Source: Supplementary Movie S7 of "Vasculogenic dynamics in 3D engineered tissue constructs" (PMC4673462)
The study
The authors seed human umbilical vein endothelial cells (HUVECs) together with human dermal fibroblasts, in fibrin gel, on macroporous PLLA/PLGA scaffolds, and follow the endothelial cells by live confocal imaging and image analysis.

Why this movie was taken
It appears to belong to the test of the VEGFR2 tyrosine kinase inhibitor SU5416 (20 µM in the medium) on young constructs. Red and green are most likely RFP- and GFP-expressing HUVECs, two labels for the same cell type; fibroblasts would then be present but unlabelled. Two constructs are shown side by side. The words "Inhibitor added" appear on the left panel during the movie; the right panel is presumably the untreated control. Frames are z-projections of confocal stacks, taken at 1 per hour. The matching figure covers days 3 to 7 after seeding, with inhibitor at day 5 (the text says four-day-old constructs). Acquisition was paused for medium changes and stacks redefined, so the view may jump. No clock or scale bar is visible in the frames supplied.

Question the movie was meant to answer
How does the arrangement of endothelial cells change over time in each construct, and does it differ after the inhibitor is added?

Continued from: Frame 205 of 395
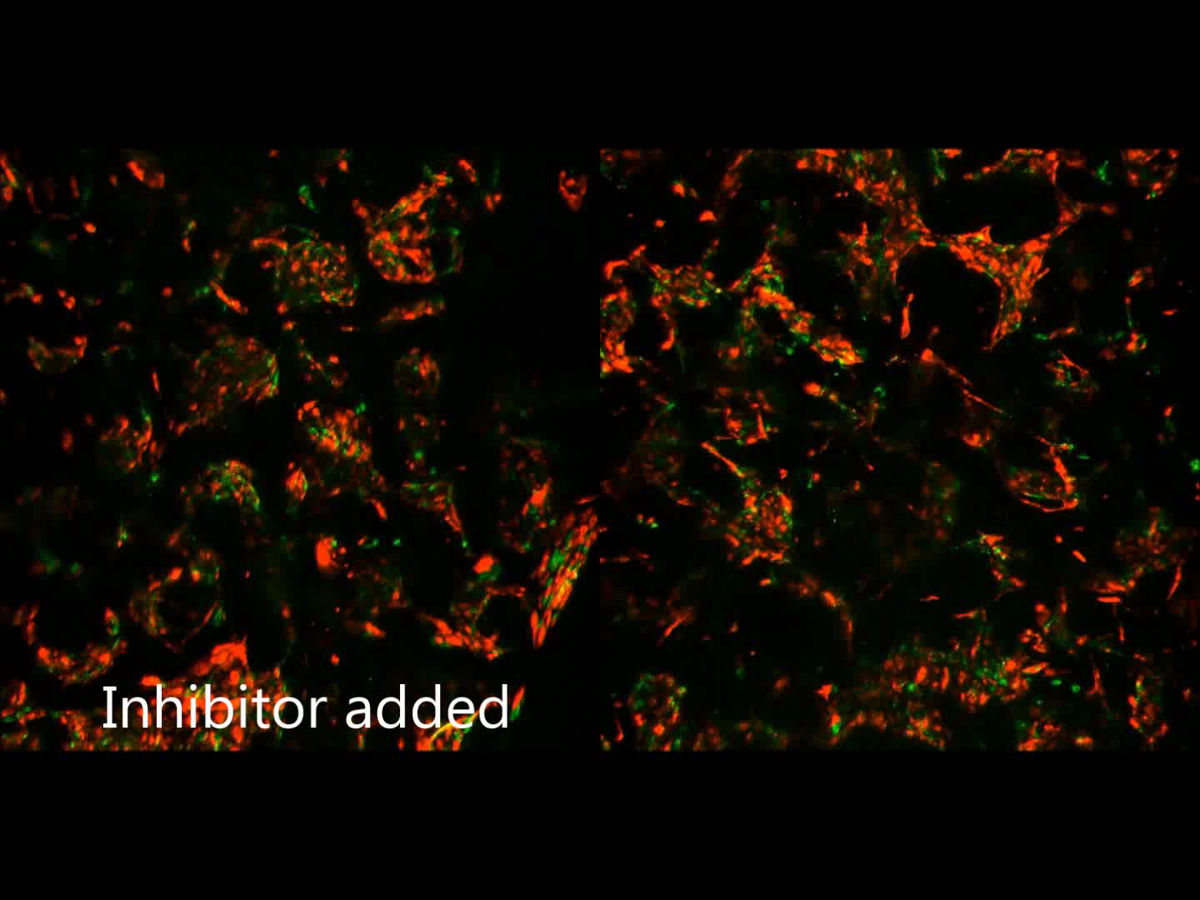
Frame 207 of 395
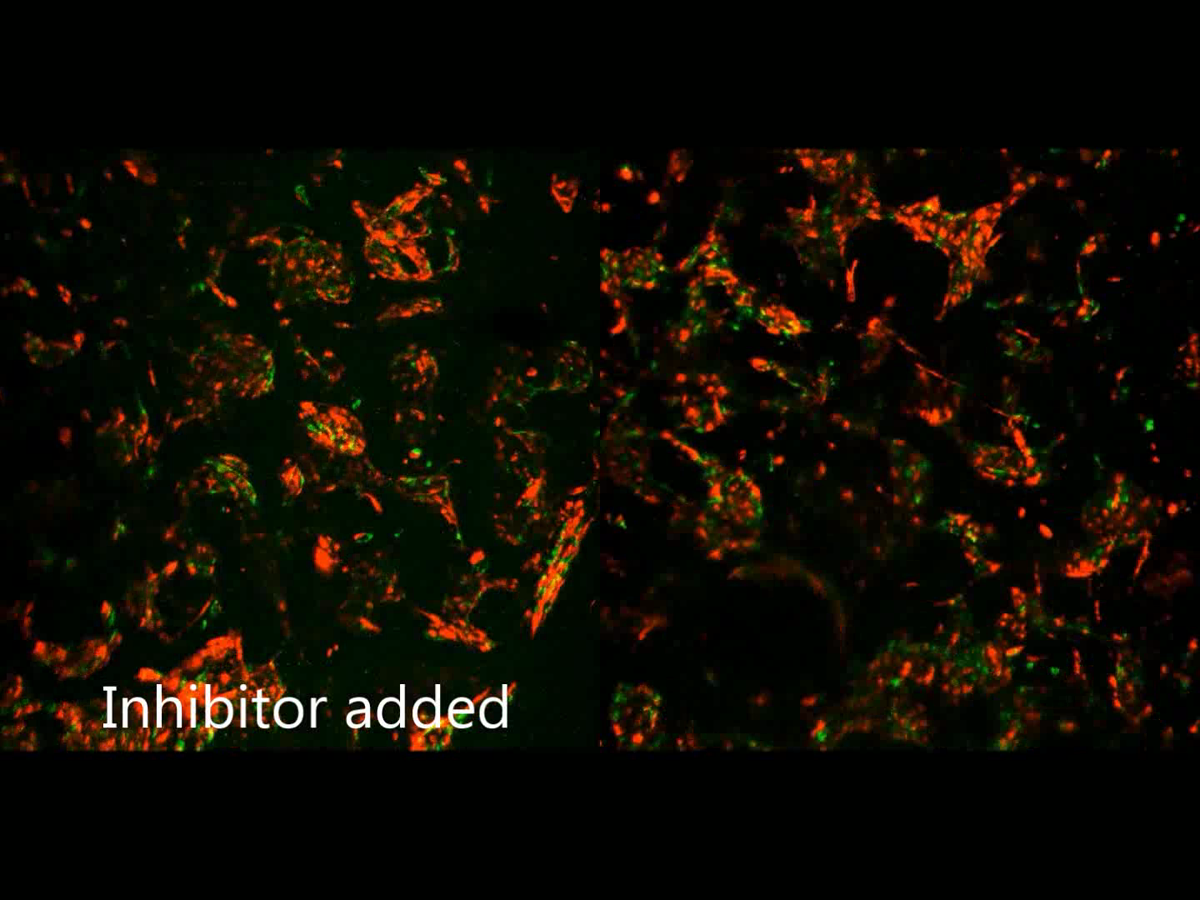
The endothelial cells keep their overall arrangement across a pause in imaging, and the inhibitor probably reached them here rather than when the label appeared. A diffuse haze in the GFP channel appears abruptly in the treated construct and not in the control, as new, weakly fluorescent medium or drug would produce, though nothing identifies its source. This is the 48th hourly step, which is day 5 if imaging began on day 3. Neighbouring groups in the control shift together, and cells sharpen or appear in both constructs, as a redefined stack would produce, so the abrupt step is not evidence of a response to SU5416. The treated endothelial cells remain in recognisable islands, with no collapse or widespread rounding. The central island looks more compact and the spindle-shaped bundle slimmer; contraction is possible, but the changed view explains these equally well. Faint branched cells near that construct's edge were probably out of range before.

In the control, the triangular node keeps its main link. The diagonal strand and the curved group's thin process point toward each other but remain separated by a gap, supporting alignment rather than a completed bridge. Later drug effects should be judged against this new view.

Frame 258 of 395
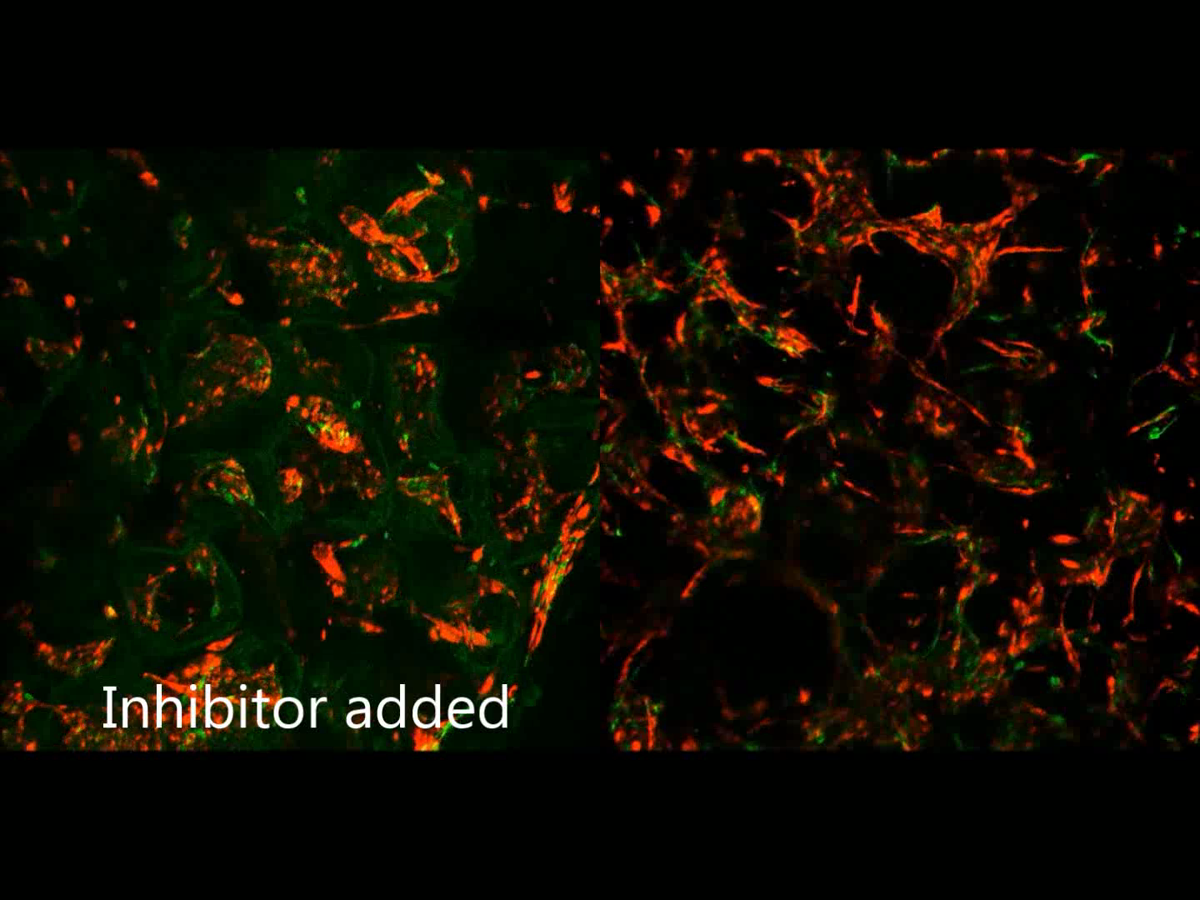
The two constructs now diverge: control endothelial cells enter vigorous sprouting while inhibited cells stay largely confined to their islands. In the control, over about twelve hours, compact cells progressively become spindles with fine processes. The triangular node's lower arm grows a tapered tip that meets the lengthening diagonal strand late in the interval, though overlap in depth remains possible. Its outer side sends a long process sideways, and elongated cells appear along the rim of the large lower void, probably using a pore wall as a track. Fresh medium may have strengthened this burst, but a few cells were already extending before the pause.

In the treated construct, many island cells look rounder and more granular and the islands thin a little. This fits reduced VEGFR2-driven spreading and migration, but not wholesale death. Inhibition of shape change is clearly incomplete: the spindle-shaped edge cord stays aligned and grows a pointed tail, the strand beneath the rimmed island re-extends its thin tail, that island's cells gather into thick, smooth cords, and the rounded cell near the centre elongates again. The haze that outlines pores, strongest before mid-interval, is probably scaffold or drug fluorescence, not new GFP-expressing cells.

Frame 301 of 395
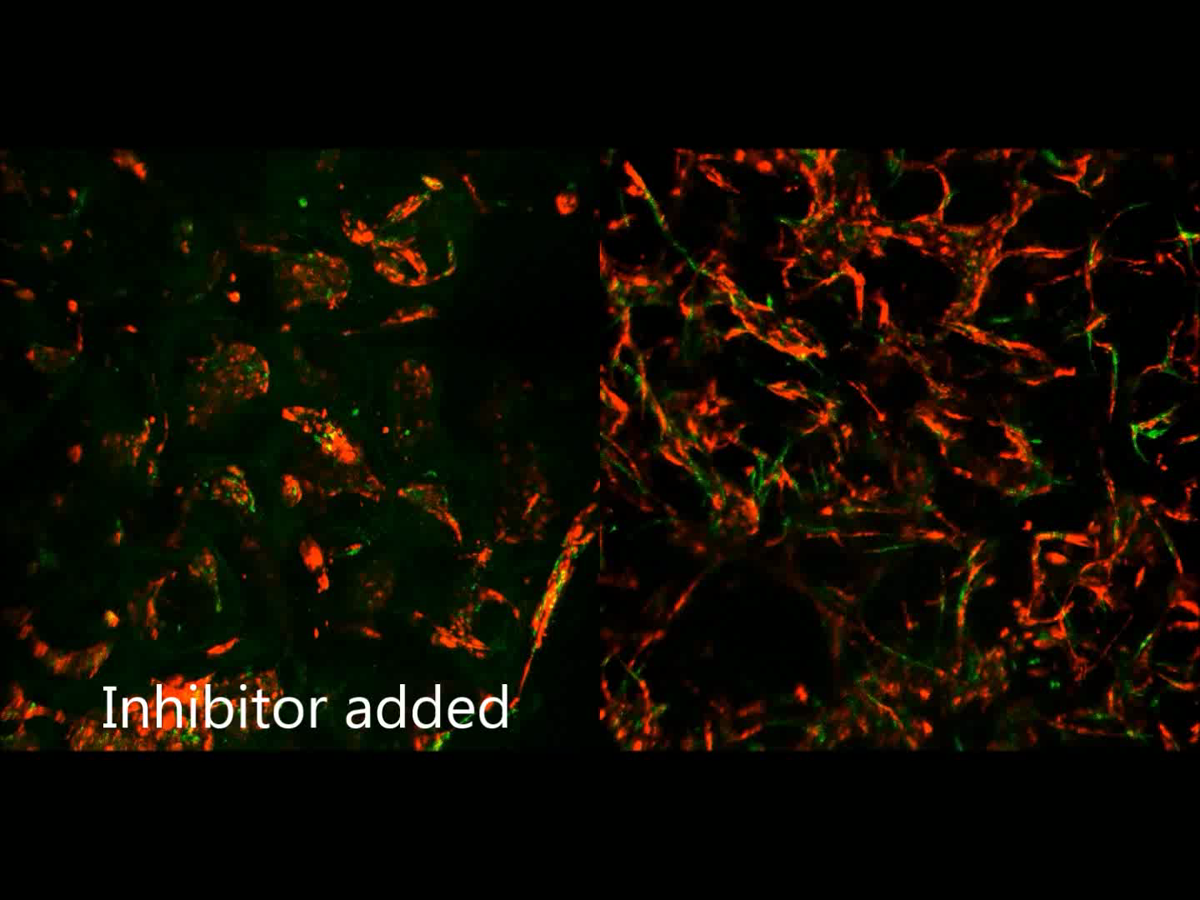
The gap between the constructs widens: control endothelial cells assemble longer cords, while inhibited cells thin out within their islands. In the control, the triangular node's lower arm changes partners. The diagonal strand I thought it had met frays and fades around mid-interval, while the arm joins a neighbouring spindle-shaped group that lengthens into a thick, multicellular cord. Across the node's large gap, a thin, mostly GFP-labelled process first reaches an isolated rod of cells, and the link then thickens, probably as more cells follow. Farther out, a long strand of both labels extends toward the construct's corner, and fragments beyond the lower void align into a lattice. These contacts remain unproven in depth.

In the treated construct, islands become sparser and dimmer, consistent with lost VEGFR2-driven survival and spreading, though the falling haze suggests imaging contributes. Response is uneven: the edge cord contracts into a slim spindle with a long tail, so inhibited cells still align and change shape without visibly bridging islands.

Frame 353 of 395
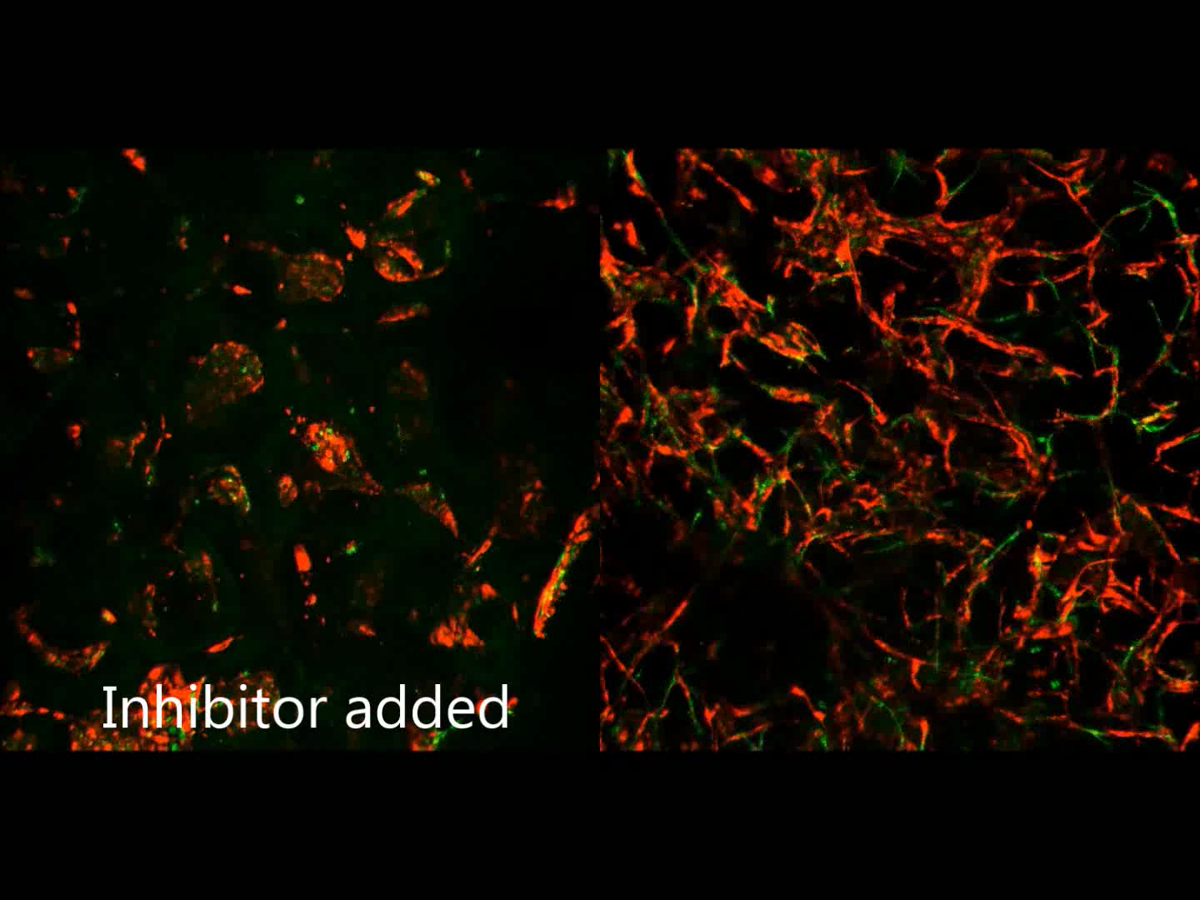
Control endothelial cells are now linking their cords into a mesh, while inhibited cells mostly retract and compact. In the control, the triangular node's outer process reaches a long strand beyond it before mid-interval and the link becomes continuous. A thick sprout below the branched sheet lengthens toward the cells beneath it, appears to meet them around mid-interval, then becomes a thin, straight cord as its base draws back into the sheet. That order suggests adhesion followed by tension along the new link, though depth overlap remains possible. Near the centre, both labels mix in short cords around several dark openings, probably mesh spaces rather than lumens. Pruning continues: the long, GFP-rich strand toward the near corner thins and fades.

In the treated construct, the edge spindle gradually withdraws its long tail and ends bluntly, so the extension I noted at frame 301 did not last. The central elongated group shortens into a clump, leaving small fragments behind. This fits weakened VEGFR2-driven protrusion and perhaps survival. Yet many islands persist and a rounded cell near the upper edge stretches, so neither survival nor shape change is abolished.

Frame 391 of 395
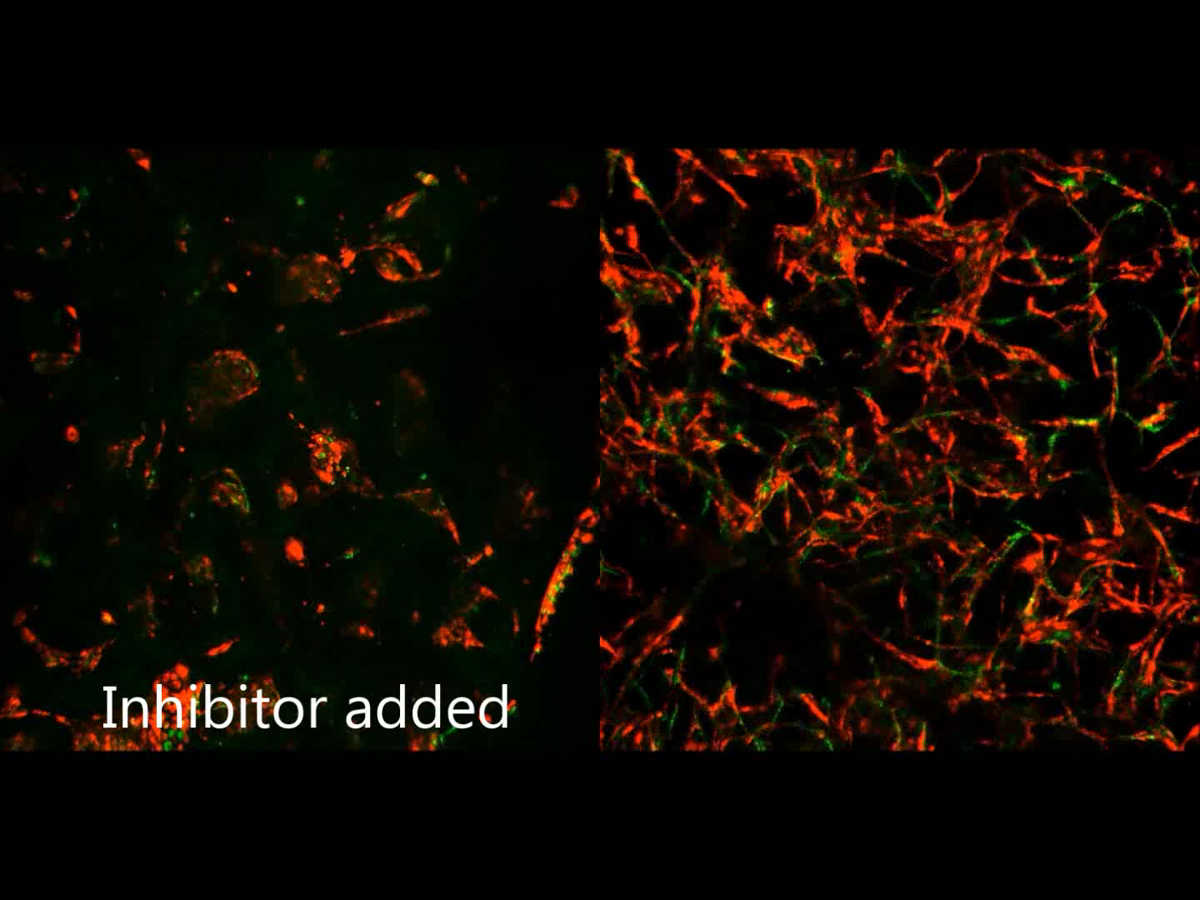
Control endothelial cells are consolidating some contacts of their mesh into shared branch points while other links wear thin. The triangular node's lower arm and the neighbouring spindle cord draw into a thick, several-armed junction by mid-interval. The spindle's free end reaches the cord descending from the sheet, where a short neighbour makes a V, and holds on there as a thin thread. As that contact forms, the V's own tie to the sheet stretches until by the end only a faint thread remains, and the node's outer link breaks into beads. Near the centre, a GFP-rich process lengthens into an arch across a dark space. Cells pulling toward a few strong junctions would thin the links between them; lumens remain unproven.

In the treated construct, the central clump loses its trailing extension and an elongated cell below it rounds up, consistent with weakened VEGFR2-driven spreading. Yet the strand beneath the rimmed island stretches into a long, thin spindle, and the edge cord regains a pointed tip, so its blunt end was temporary. The rimmed island even sends a thin arch to the clump beside it, a rare apparent bridge. SU5416 therefore appears to limit network assembly more than individual shape change, although the constructs differed from the start.

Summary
HUVECs build a network by spreading, crawling, adhering and pulling on one another, probably using pore walls as tracks and fibroblasts for matrix and VEGF. At frame 1 the construct to be treated holds separate, pore-sized islands, while the presumed control already has a branched sheet and a long diagonal cord. Before any drug, cells in both condense into compact groups, many thin links form and fail, and the control's longest cord breaks up (31 to 96). The area covered by cells falls by about 40% in each construct, so early loss is not a drug effect.

The inhibitor label appears at frame 197, but the view jumps and a haze appears only in the treated construct at 207, which is probably when the drug arrived. Images change every four or five video frames, so at one per hour 207 is about 48 hours in and the last image about 91. By 258, control cells have become spindles with long processes. They join into cords by 301 and a mesh by 353, and share branch points by 391. Treated cells stay largely confined to their islands, which become sparser and dimmer, with rounder cells and few bridges. Some still elongate. Lumens are never shown.

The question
The movie answers partly. The arrangements clearly diverge after the inhibitor: from 207 to 391 control coverage rises by about 60% and the summed length of its strands roughly doubles, while both roughly halve in the treated construct. This fits a need for VEGFR2 signalling in sprouting, network assembly and probably survival. In a similar HUVEC and dermal fibroblast co-culture, other VEGFR2 inhibitors also left clusters instead of a network and cut HUVEC coverage (PMC9025250).

Cause is less certain. There is one construct per condition, the two differed at frame 1, links were already failing and coverage falling before treatment, and the view was redefined at 207. Dimming and lost depth may exaggerate cell loss, and neither death nor receptor activity is measured. SU5416 can also inhibit other kinases.

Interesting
Control cells condense before they sprout. A few processes appear by 205, and the main burst falls between 207 and 258. Fresh medium could strengthen it, but is unlikely to be the only trigger; fibroblasts reaching a supportive state is another guess. Shifting the medium change and varying fibroblast age would separate these.

The treated edge cord survives and remains long and aligned at 391 while nearby islands thin, extending and withdrawing its tip several times. Wall anchorage, tight adhesion between cells or fibroblast contact might sustain it without VEGFR2. Persistence is clear, mechanism uncertain; label fibroblasts and the scaffold, stain phospho-VEGFR2 and VE-cadherin, and test integrin blockade.

Control branches appear to swap partners: the node's lower arm loses the diagonal strand and joins a spindle cord (258 to 301). That cord's free end then reaches a second cord descending from the sheet (about 365 to 370), whose own tie to the sheet thins to a thread by 391. Tension may select which links survive. I am moderately sure of the swap, given overlap in depth; laser-cutting one cord, or inhibiting myosin, while imaging in full 3D would test it.

